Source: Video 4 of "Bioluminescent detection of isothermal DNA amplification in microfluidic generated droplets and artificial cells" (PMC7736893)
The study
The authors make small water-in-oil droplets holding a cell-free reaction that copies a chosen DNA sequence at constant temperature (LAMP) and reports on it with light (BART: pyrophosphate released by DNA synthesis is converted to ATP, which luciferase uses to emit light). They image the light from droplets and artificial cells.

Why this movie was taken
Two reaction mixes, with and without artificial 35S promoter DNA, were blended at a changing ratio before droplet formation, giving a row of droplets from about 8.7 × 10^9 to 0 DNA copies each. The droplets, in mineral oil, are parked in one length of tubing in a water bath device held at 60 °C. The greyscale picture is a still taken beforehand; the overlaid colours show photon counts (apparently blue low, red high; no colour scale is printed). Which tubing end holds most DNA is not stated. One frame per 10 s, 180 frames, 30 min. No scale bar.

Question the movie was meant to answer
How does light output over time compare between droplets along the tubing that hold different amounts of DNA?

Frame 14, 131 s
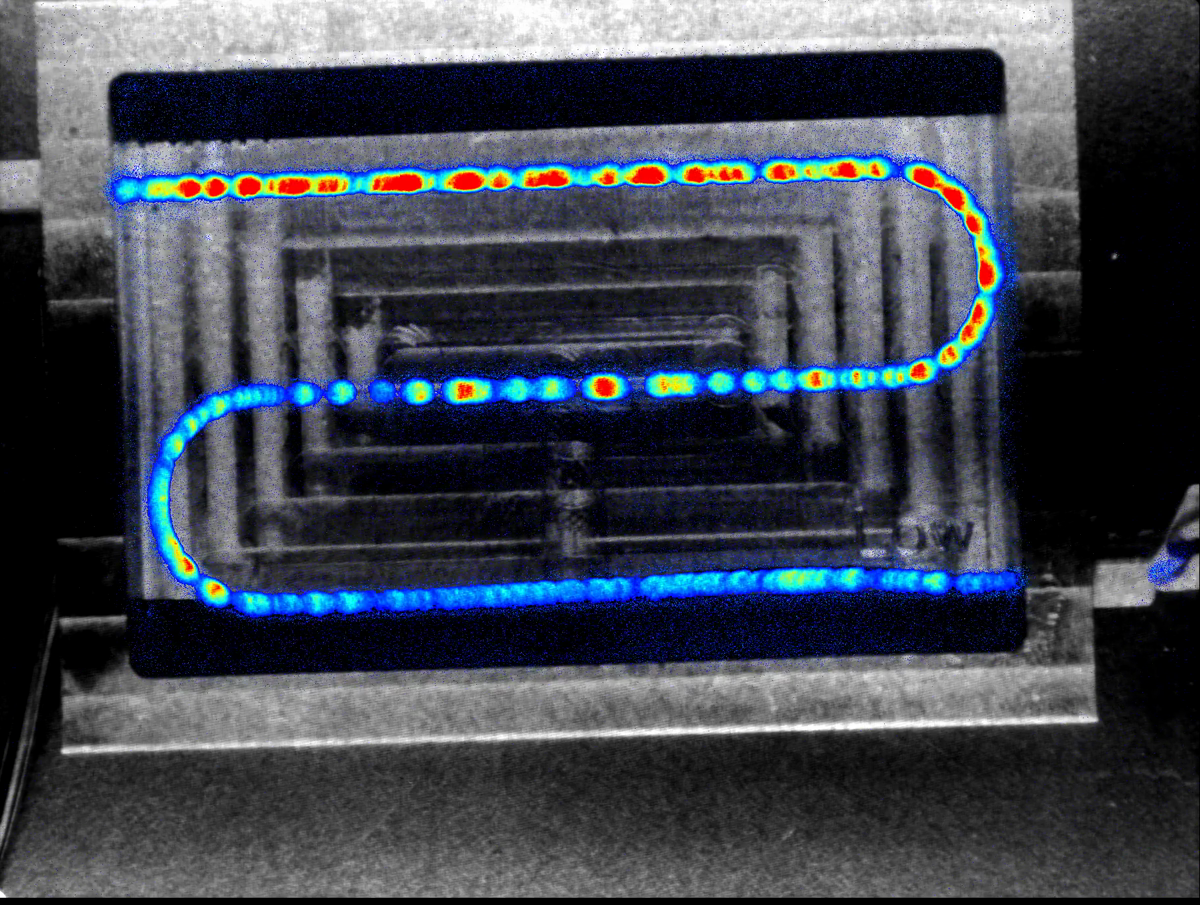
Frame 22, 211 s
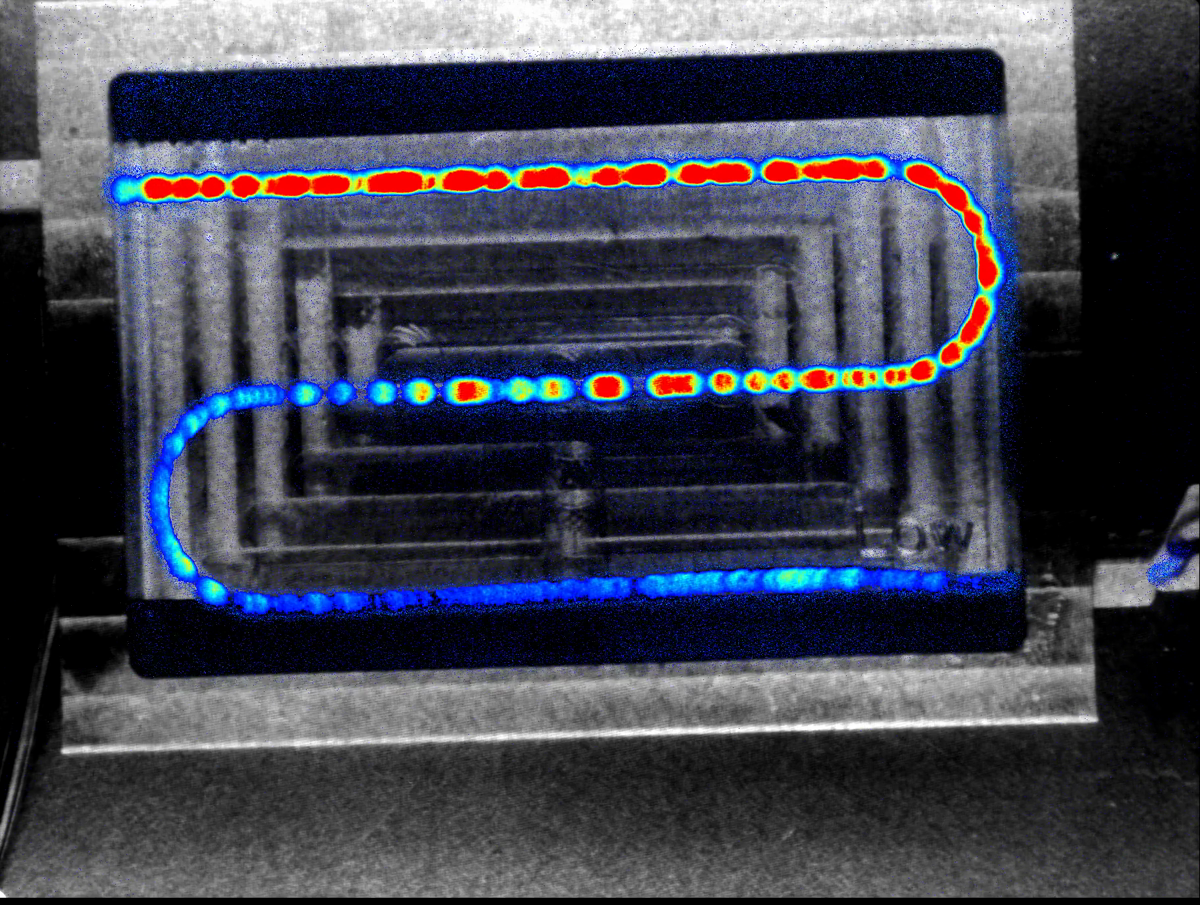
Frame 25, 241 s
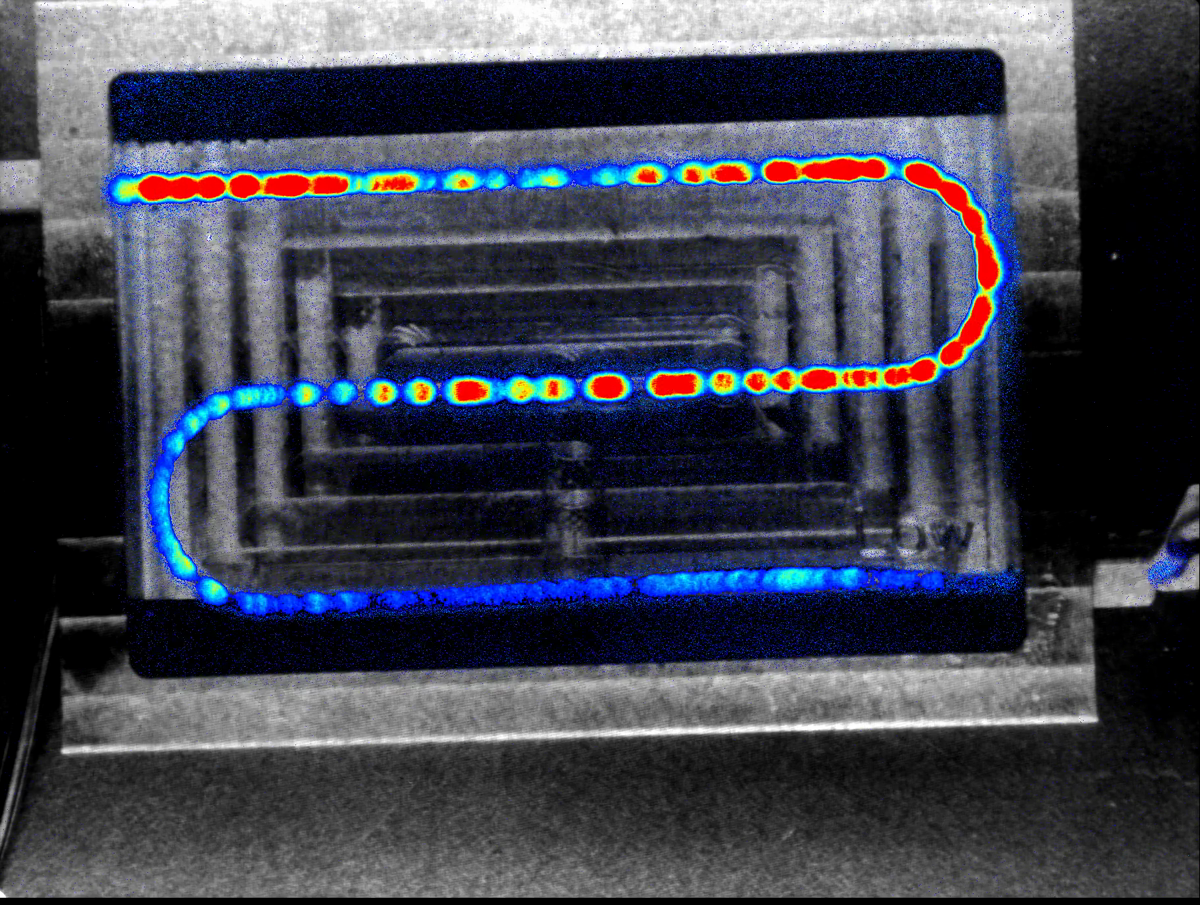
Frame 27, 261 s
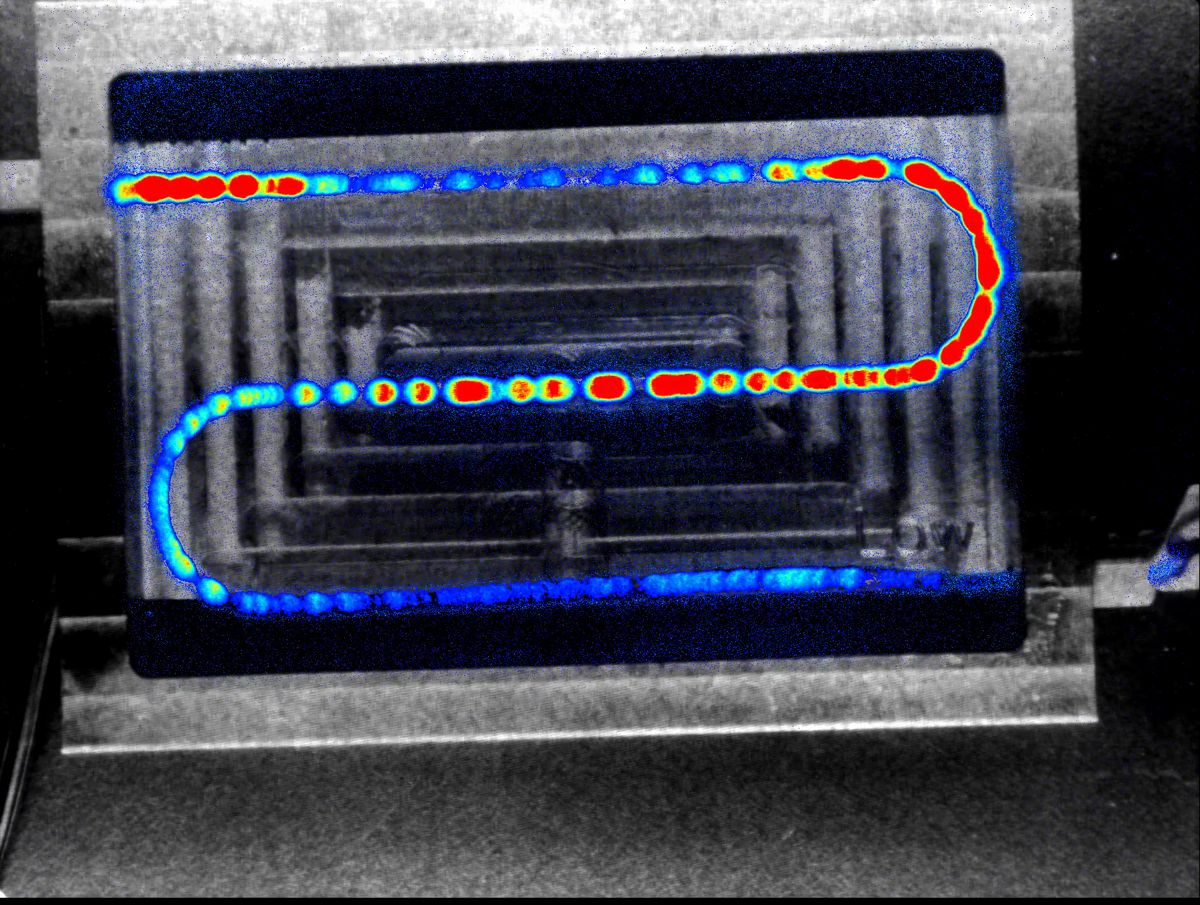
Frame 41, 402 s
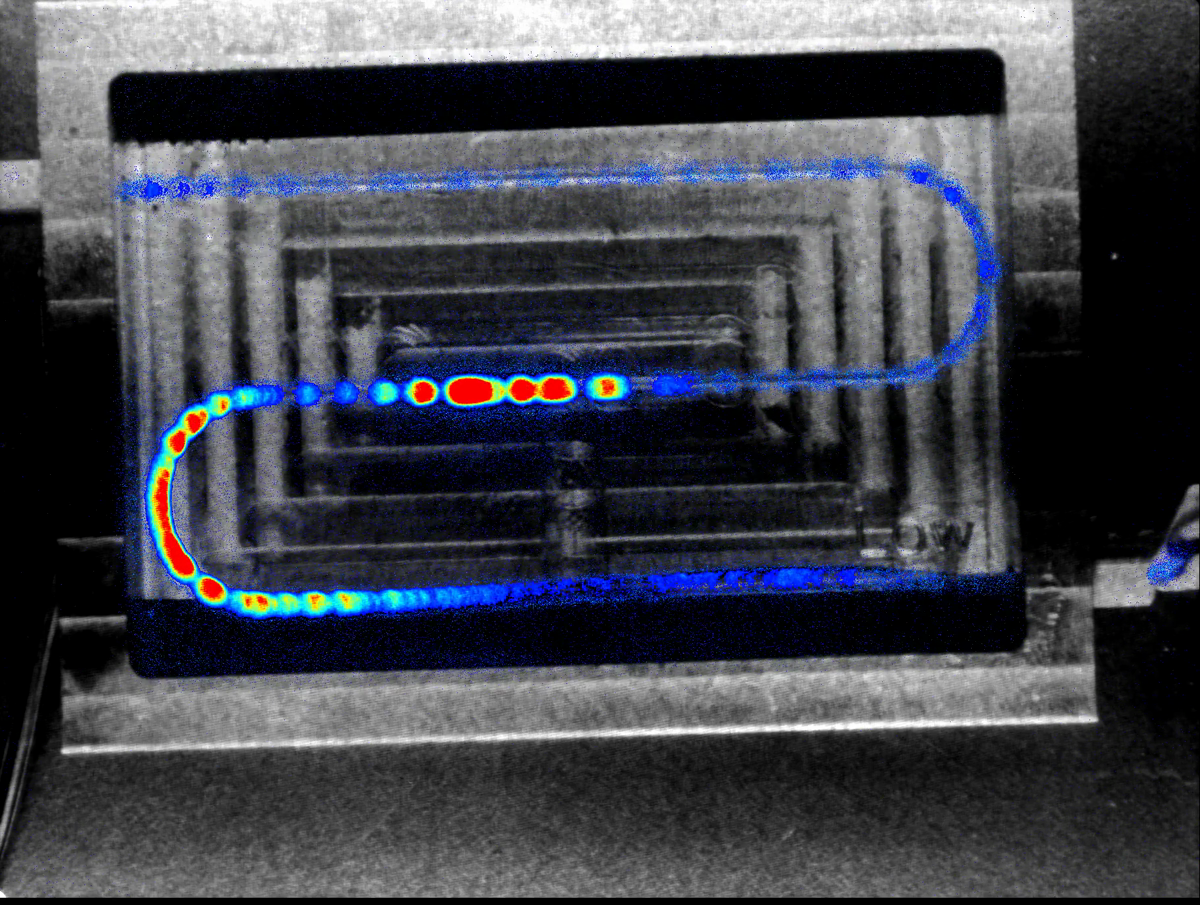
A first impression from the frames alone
Order of switching on and order of switching off are reversed within the middle run. Seen: by 201-211 s the central middle-run droplets are already at or near the top of the count range, while those next to the second bend are at low counts. The bend-side droplets rise only between about 241 and 352 s, yet they have mostly collapsed by 402 s. The central droplets, which rose first, are still strong at 402 s and still visible at 463 s. Established: BART light-up reports accumulated pyrophosphate-derived ATP, and the collapse is attributed to APS running out and pyrophosphate inhibiting luciferase. Less template should delay both events in the same order. Inference: the rise and the shutdown are not set by one variable. The lit interval seems to vary from droplet to droplet, through APS supply, synthesis rate, droplet size or interface effects, or temperature. Earlier notes recorded the late central collapse but not the reversal relative to onset. Caveat: larger droplets reach the clipped range at a lower concentration of light-producing reaction, so their onset may look early.

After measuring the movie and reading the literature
Middle droplets go dark late without starting late
In one row of glowing DNA-copying droplets, five droplets in the middle went dark about 8 to 64 seconds after the next three lower-DNA droplets further along, although they had not clearly started later, which suggests that something besides DNA amount sets when the light stops; the cause was not tested.

First, what could not be tested: no raw counts, droplet volumes or temperature map exist here, there is one gradient movie, and the strictest onset test went against the claim.

A DNA-copying droplet in this assay brightens as pyrophosphate is converted to ATP, then goes dark as APS is spent or pyrophosphate inhibits luciferase. Fewer copies should delay both events; in bulk tubes onset and peak times shift in parallel. DNA falls along the tubing from top left to bottom right, so the middle run should switch off from right to left.

It does not. Five central droplets half-collapse at frames 41-45, after the next three downstream at 38-40: 15 of 15 pairs, by 8 to 64 s. Against six bend-side droplets it is 21 of 30, because collapse is late again further round the bend. The shutdown half of the finding is real, but local.

The onset half is weaker. All five central droplets lack the mid-assay dip seen in all six bend-side droplets, so they look early at any fixed brightness. Relative to each droplet's own minimum they start before the nearest three in 14 of 15 pairs at 1.3-fold, 9 at 1.6-fold and 6 at doubling, where clipping handicaps the brightest. The safe statement is that they do not clearly start later, yet finish later.

The first reader's inference that one variable is not enough is therefore reasonable. The proposed causes are untested. APS supply is unlikely, as the blended mixes are described as differing in DNA. Length does not account for it alone: residual delay is smooth along the tube while length is not, and links to the missing dip and bright peak survive controlling for length. Slower warming or a cooler stretch could produce this, and top-run droplets that start dim also collapse late. But in the middle run initial brightness does not track the delay, only two of five central droplets start clearly dim, and the top-run link to the missing dip is not significant. Irregular production remains a serious rival, since position and production order are the same thing.

Uniform-template movies show no significant link between onset and collapse, which cannot test a gradient reversal.

The paper already plots ROI 9 as a late outlier, without discussing it in the passages read. What is new is modest: start and stop were separated droplet by droplet, showing that time-to-peak misorders a few parked droplets.

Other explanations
1. Irregular droplet production giving off-trend composition or larger, merged droplets, 30%. For: gaps and the longest droplets (53 and 63 px) lie here; production order equals position, so smoothness fits equally; length keeps a partial link of 0.45 after controlling for hump/dip. Against: residual against length is only rho 0.43, p=0.05; short x=520 (32 px) collapses 4.6 and 4.3 frames after 344 (36 px) and 306 (37 px). That is one droplet, and the lengths are optical, not volumes.

2. Lower DNA in the central stretch, 10%. It would delay collapse, but should delay onset as much: onset and peak shift with identical gradients against copy number in bulk. At doubling, onset is not consistently earlier (6/15), so it is not excluded.

3. Display clipping or droplet size in the image, about 10% for the whole effect. It explains much of the fixed-brightness early onset. It does not explain collapse order at low levels or the authors' count curves.

4. Unequal APS supply: low. Methods describe two LAMP-BART solutions, with and without DNA, so blending should not change APS (inference).

5. Enzyme loss at the oil interface: not excluded; known for smaller droplets.

6. Swapped droplets: not seen.

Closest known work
Nearest: PMC7736893 (opened, source), which plots the same droplets, including the late ROI 9, without comment. Left as new: the droplet-by-droplet separation of onset and collapse, and the missing dip in five neighbours.

PMC2994769 (opened in passages, Gandelman 2010): same chemistry; inflexion and peak times shift in parallel with copy number; early decay attributed to dNTP background, product inhibition and thermal inactivation. Differs: bulk tubes, no order reversal in the passages read.

PMC6976701 (opened in passages): temperature and other conditions can affect LAMP rate and timing-based quantification. Differs: bulk partitions, no onset/collapse comparison seen.

PMC11235653 (opened in passages): droplet size and polymerase adsorption change assay time. Differs: fluorescent RT-LAMP, no shutdown.

PMC3388468 (opened in passages): LAMP-BART and inhibitors; less close. Papers in a check were seen by title and opening only.

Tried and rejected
Off-axis glow as an unclipped substitute for peak counts: too faint in the middle run. Length as sole cause: rho 0.43 in the middle run, -0.14 in the top run. Cooling at the bath centre everywhere: not supported, since the top run collapses earliest near its centre (frame about 24.6) and later at both ends. Dim start as a marker of cooling in the middle run: failed (rho -0.07). Identity swaps: not seen. x=382 was excluded because it alone lost most of its light between frames 5 and 10. Baseline choice: a downstream-only trend leaves the central residuals at +7.7 to +13.9 frames, larger than with the mixed baseline (+4.4 to +8.1), so their size is baseline-dependent but their sign is not.

